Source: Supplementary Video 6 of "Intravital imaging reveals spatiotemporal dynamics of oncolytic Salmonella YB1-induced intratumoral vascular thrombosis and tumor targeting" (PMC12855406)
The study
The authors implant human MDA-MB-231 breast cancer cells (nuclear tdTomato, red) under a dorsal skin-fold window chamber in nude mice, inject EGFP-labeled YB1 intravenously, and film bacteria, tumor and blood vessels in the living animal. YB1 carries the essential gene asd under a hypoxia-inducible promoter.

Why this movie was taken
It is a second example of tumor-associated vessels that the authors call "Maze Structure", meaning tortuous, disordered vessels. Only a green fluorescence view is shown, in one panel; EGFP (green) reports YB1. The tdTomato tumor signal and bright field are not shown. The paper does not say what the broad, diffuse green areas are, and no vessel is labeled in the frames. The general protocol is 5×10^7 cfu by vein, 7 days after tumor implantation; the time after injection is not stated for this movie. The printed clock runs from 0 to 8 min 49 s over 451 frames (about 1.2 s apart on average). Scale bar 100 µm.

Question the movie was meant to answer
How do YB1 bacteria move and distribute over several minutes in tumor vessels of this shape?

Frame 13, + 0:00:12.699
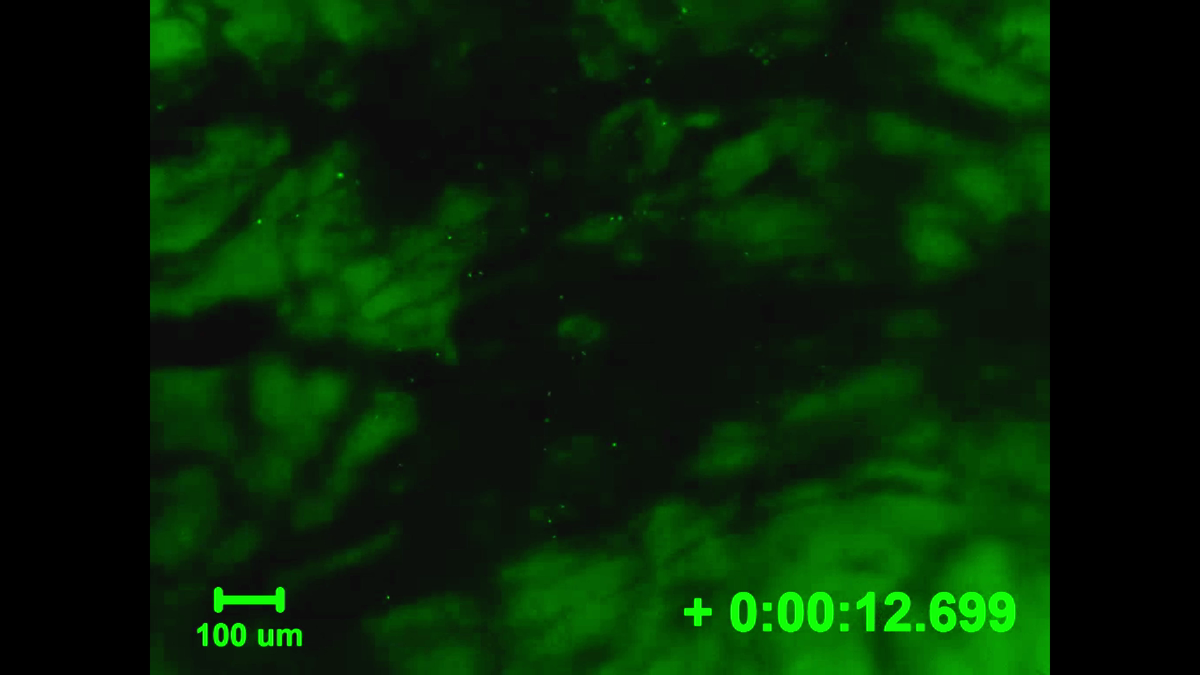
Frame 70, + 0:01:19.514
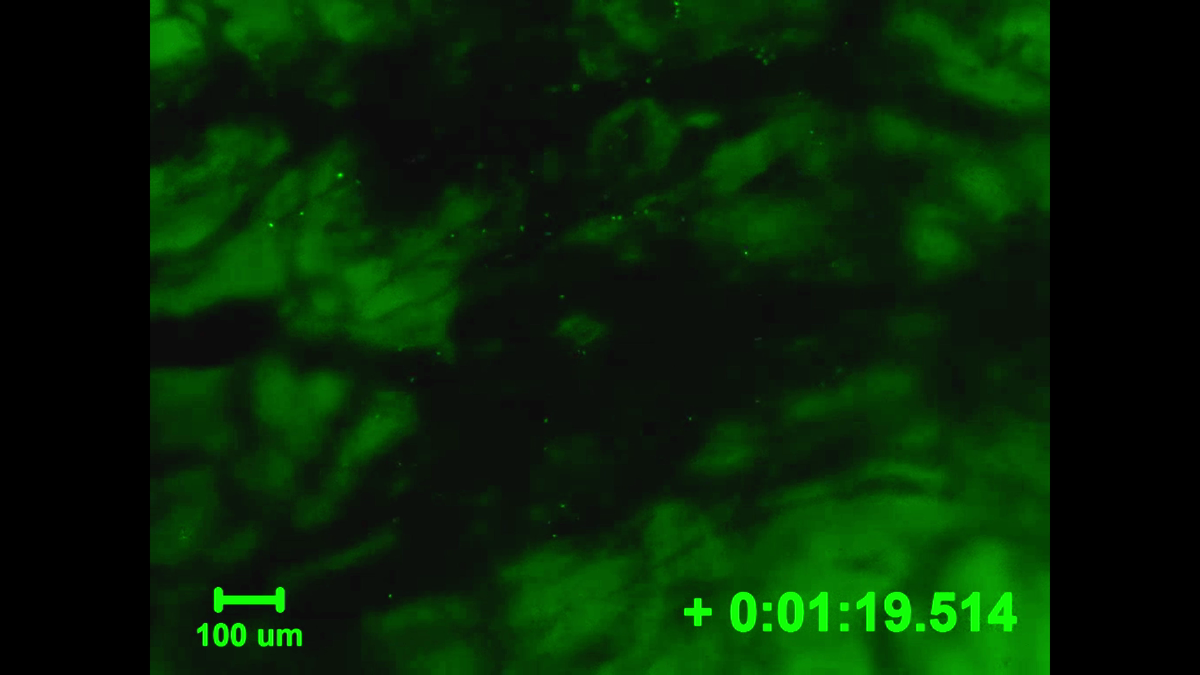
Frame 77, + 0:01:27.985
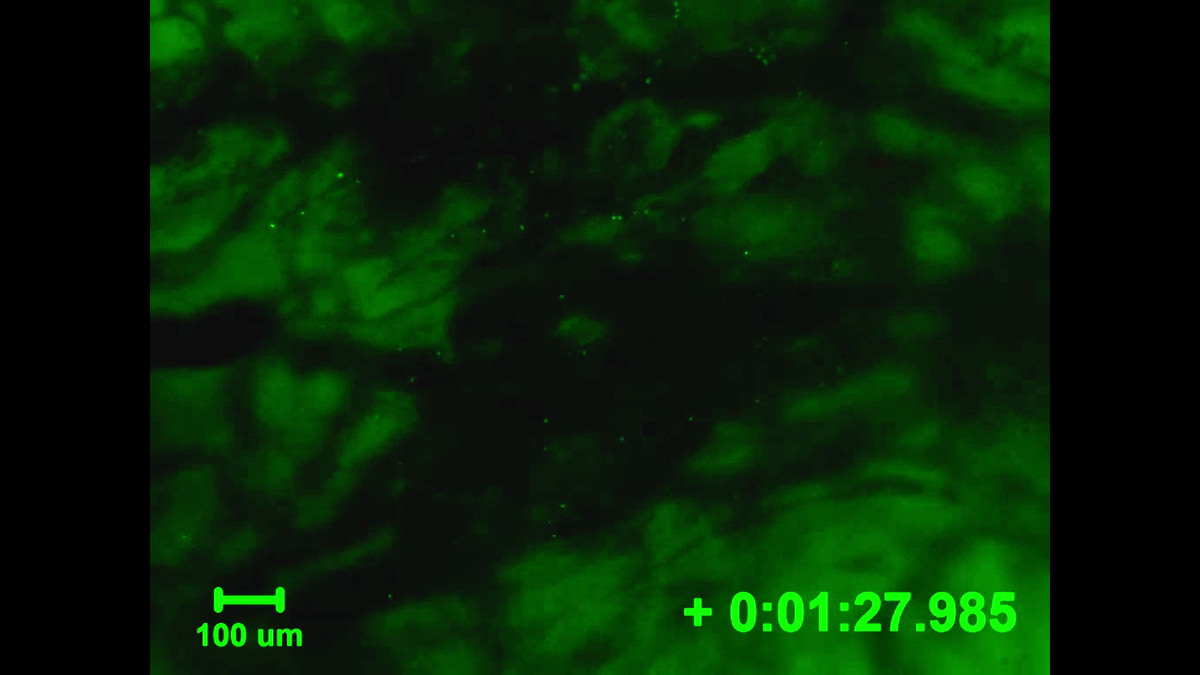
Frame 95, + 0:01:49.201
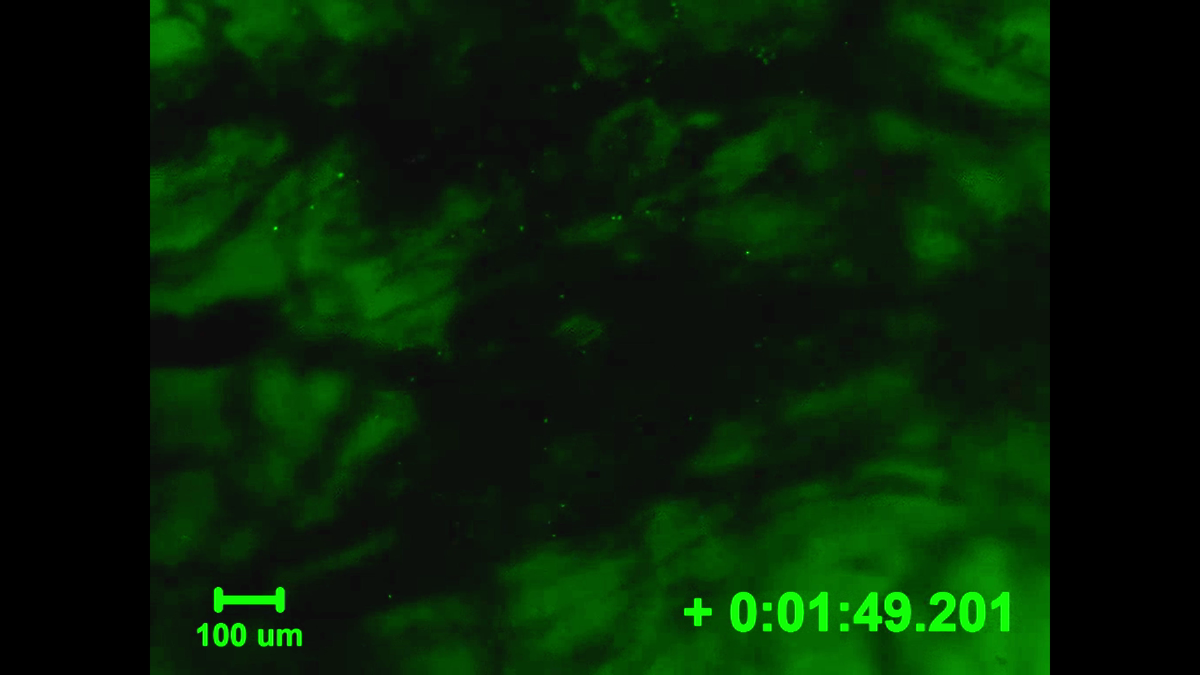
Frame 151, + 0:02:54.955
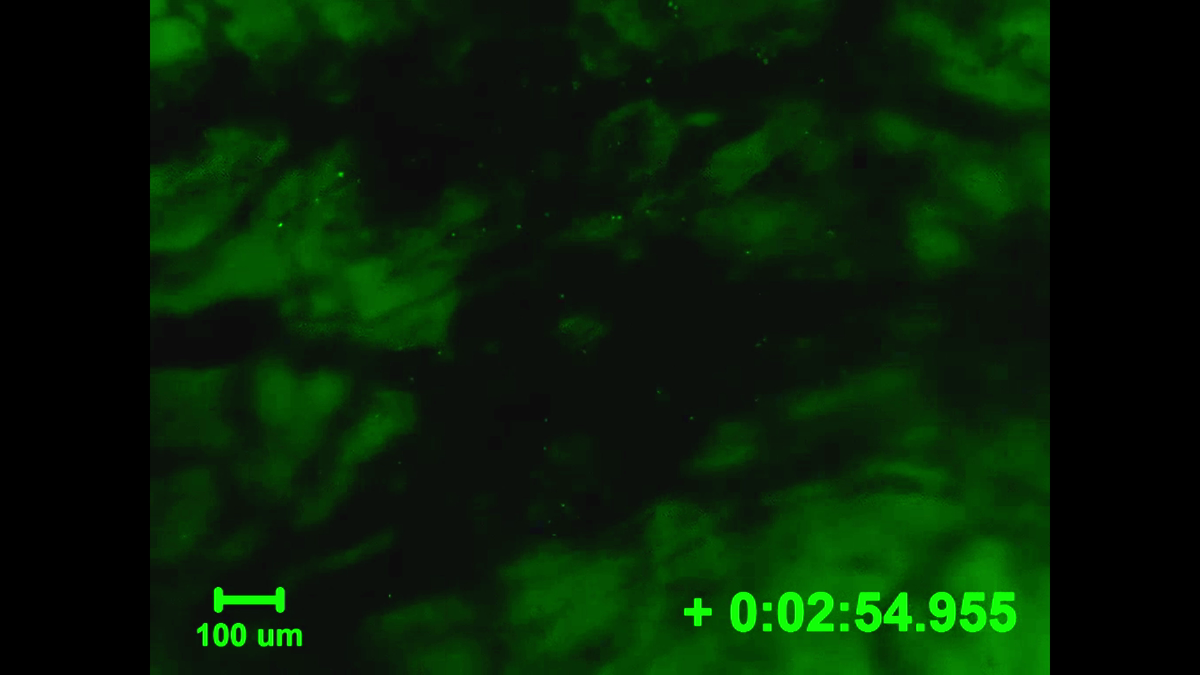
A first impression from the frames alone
YB1 reuse one narrow curved line in one direction, by stop-and-go travel far slower than capillary blood. Seen: at least eight tracks follow parts of the same line in the same sense, from 0:13 to about 8:35, at roughly 0.3-25 µm/s with pauses of seconds to more than a minute. Two cells of the first close pair follow each other in single file. Known: capillary blood typically moves at hundreds of µm/s, and Salmonella can swim at tens of µm/s. Inference: slow or plasma-only flow, or dragging along a wall, fits better than independent swimming, because direction and path are shared. This gives an unlabelled trajectory map of a channel and suggests that poorly perfused tumor branches deliver YB1 in steps. Fast cells may be missed at about 1 frame per second, so the slow speeds may be a selected subset.

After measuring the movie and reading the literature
Bacteria inch one way along a narrow channel
In one tumor movie, glowing Salmonella follow the same thin winding path in one direction, creeping, halting and darting ahead, most likely carried by slow flow and held up one by one; slow one-way travel also occurs in the authors' normal-vessel movie, so it is not shown to be special to tumors.

What cannot be tested comes first. This movie has no vessel label, flow tracer, host-cell label or non-motile control, so the cause of the motion is inferred.

The motion itself is real. Bright spots follow a winding path of about 700 µm from lower left to upper right. A linker that favours neither direction found 16 of 16 chains going that way, with 104 forward and one backward steps above 2 µm. Some chains may be false or pieces of one cell, since shuffled frames gave 4-13 chains; real cells number about 8-10. Speeds ran from near zero to 26 µm/s, and 7 of 11 guided segments contained halts, the longest 87 s. One of those traces swapped two neighbours; retraced alone, that cell moved at 0.96 µm/s over frames 1-61, always forward.

The path is part of a network. Some cells leave by side branches, most chains in the top channel run the other way, and the lower net is mixed, 10 against 3, around a fork. A direction fixed by channel favours carriage by flow over free swimming. In one event a cell passed a held neighbour, and the concurrent pairs show no clear common rhythm, so hold-ups look individual. Whether they are wall contact, narrowing or attachment to host cells is unknown. A dark, vessel-like trough follows only parts of the line.

Two parts of the first reading go too far. 'Far slower than capillary blood' describes visible cells only: contrast falls by about a third above 10 µm/s. Nor is the pattern shown to be a tumor property. In Video 4, presented as normal vessels, 11 of 11 chains were one-way, at guided means of 1.8-9.8 µm/s, although only 2 of 5 guided tracks halted for 4 s or more and some moved back and forth. In maze Video 3 a dot turned back.

Five of five cells seen at 326-355 µm were slow or held there, but slow places are also easiest to see, and a second proposed site failed.

The source paper describes sluggish flow and entrapment, and follows a bacterium by arrow in Fig 5B, but I found no speeds, directions or pauses. Cells moving on after a halt suggest leakier retention than entrapment. Dragging of Borrelia along vessel walls at similar speeds is known. What remains is a measured case for YB1 in one field of one movie. Beads or non-motile YB1 with a plasma tracer, filmed faster, would decide the cause.

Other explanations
1. Swimming along a channel (about 12%). For: speeds within swimming range; a Video 3 dot goes right, then back (frames 207-257); Video 4 cells jitter back and forth near the ends of some lines. Against: 104 forward to 1 backward steps on this line and different fixed senses elsewhere.
2. Bacteria on or in rolling leukocytes or platelets (about 10% as the main cause; also a possible cause of halts). For: stop-and-go at a few µm/s. Against: most spots are point-like. No host-cell label, so open.
3. The whole channel's flow stops and starts (about 5%). Against: G passes held I; D averaged 4.4 µm/s over a window in which I was nearly still. A parallel lumen near 600-640 µm would weaken this.
4. Lymphatic or tissue-space drainage (about 5%). Untested.
5. Artefact (under 2% for the motion). Drift is small. Faint marks that vanish near frames 129, 257 and 385 look like compression residue. Shuffling shows that texture makes false chains, but it does not explain an all-forward sign.

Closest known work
Nearest opened: PMC2542414 (passages). Borrelia in living mouse microvessels drag along the wall at 3-20 s per 100 µm (about 5-33 µm/s), or tether, or stop. Same: slow, interrupted travel of bacteria in vessels with overlapping speeds. Differs: a spirochete, not in tumors, wall contact established. What is left as new: measured one-way stop-and-go tracks for YB1 on one tumor path, with no proof of wall contact.
PMC2724709 (passages): Salmonella in or near tumor vessels in sections at 30 min, citing adhesion at low flow. Differs: no trajectories.
PMC12855406 (source): cites earlier intravital work with about 0.035% stable adhesion; those originals were not opened.

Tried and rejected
Field-wide linking gave many false tracks and served only as a map. A greedy tracer gave 78 forward and 7 backward steps, losing D and G. The endpoint-guided tracer gave 93 to 1 but swapped A1 with A2; it was replaced by the endpoint-free linker. Tumor specificity rejected: Video 4 has 11 of 11 one-way chains, with steps 26/0, 72/8, 10/4 and 17/0 on four lines. My earlier statement that Video 4 cells halt mostly one way was too broad: only 2 of 5 guided tracks met the halt rule, and one of those took 10 forward and 6 backward steps. A second Video 4 track was cut off before a back-and-forth stretch visible in the kymograph. Synchronous pulsing not supported. Hold site at 600-630 µm not supported. Video 3 speeds not computed.

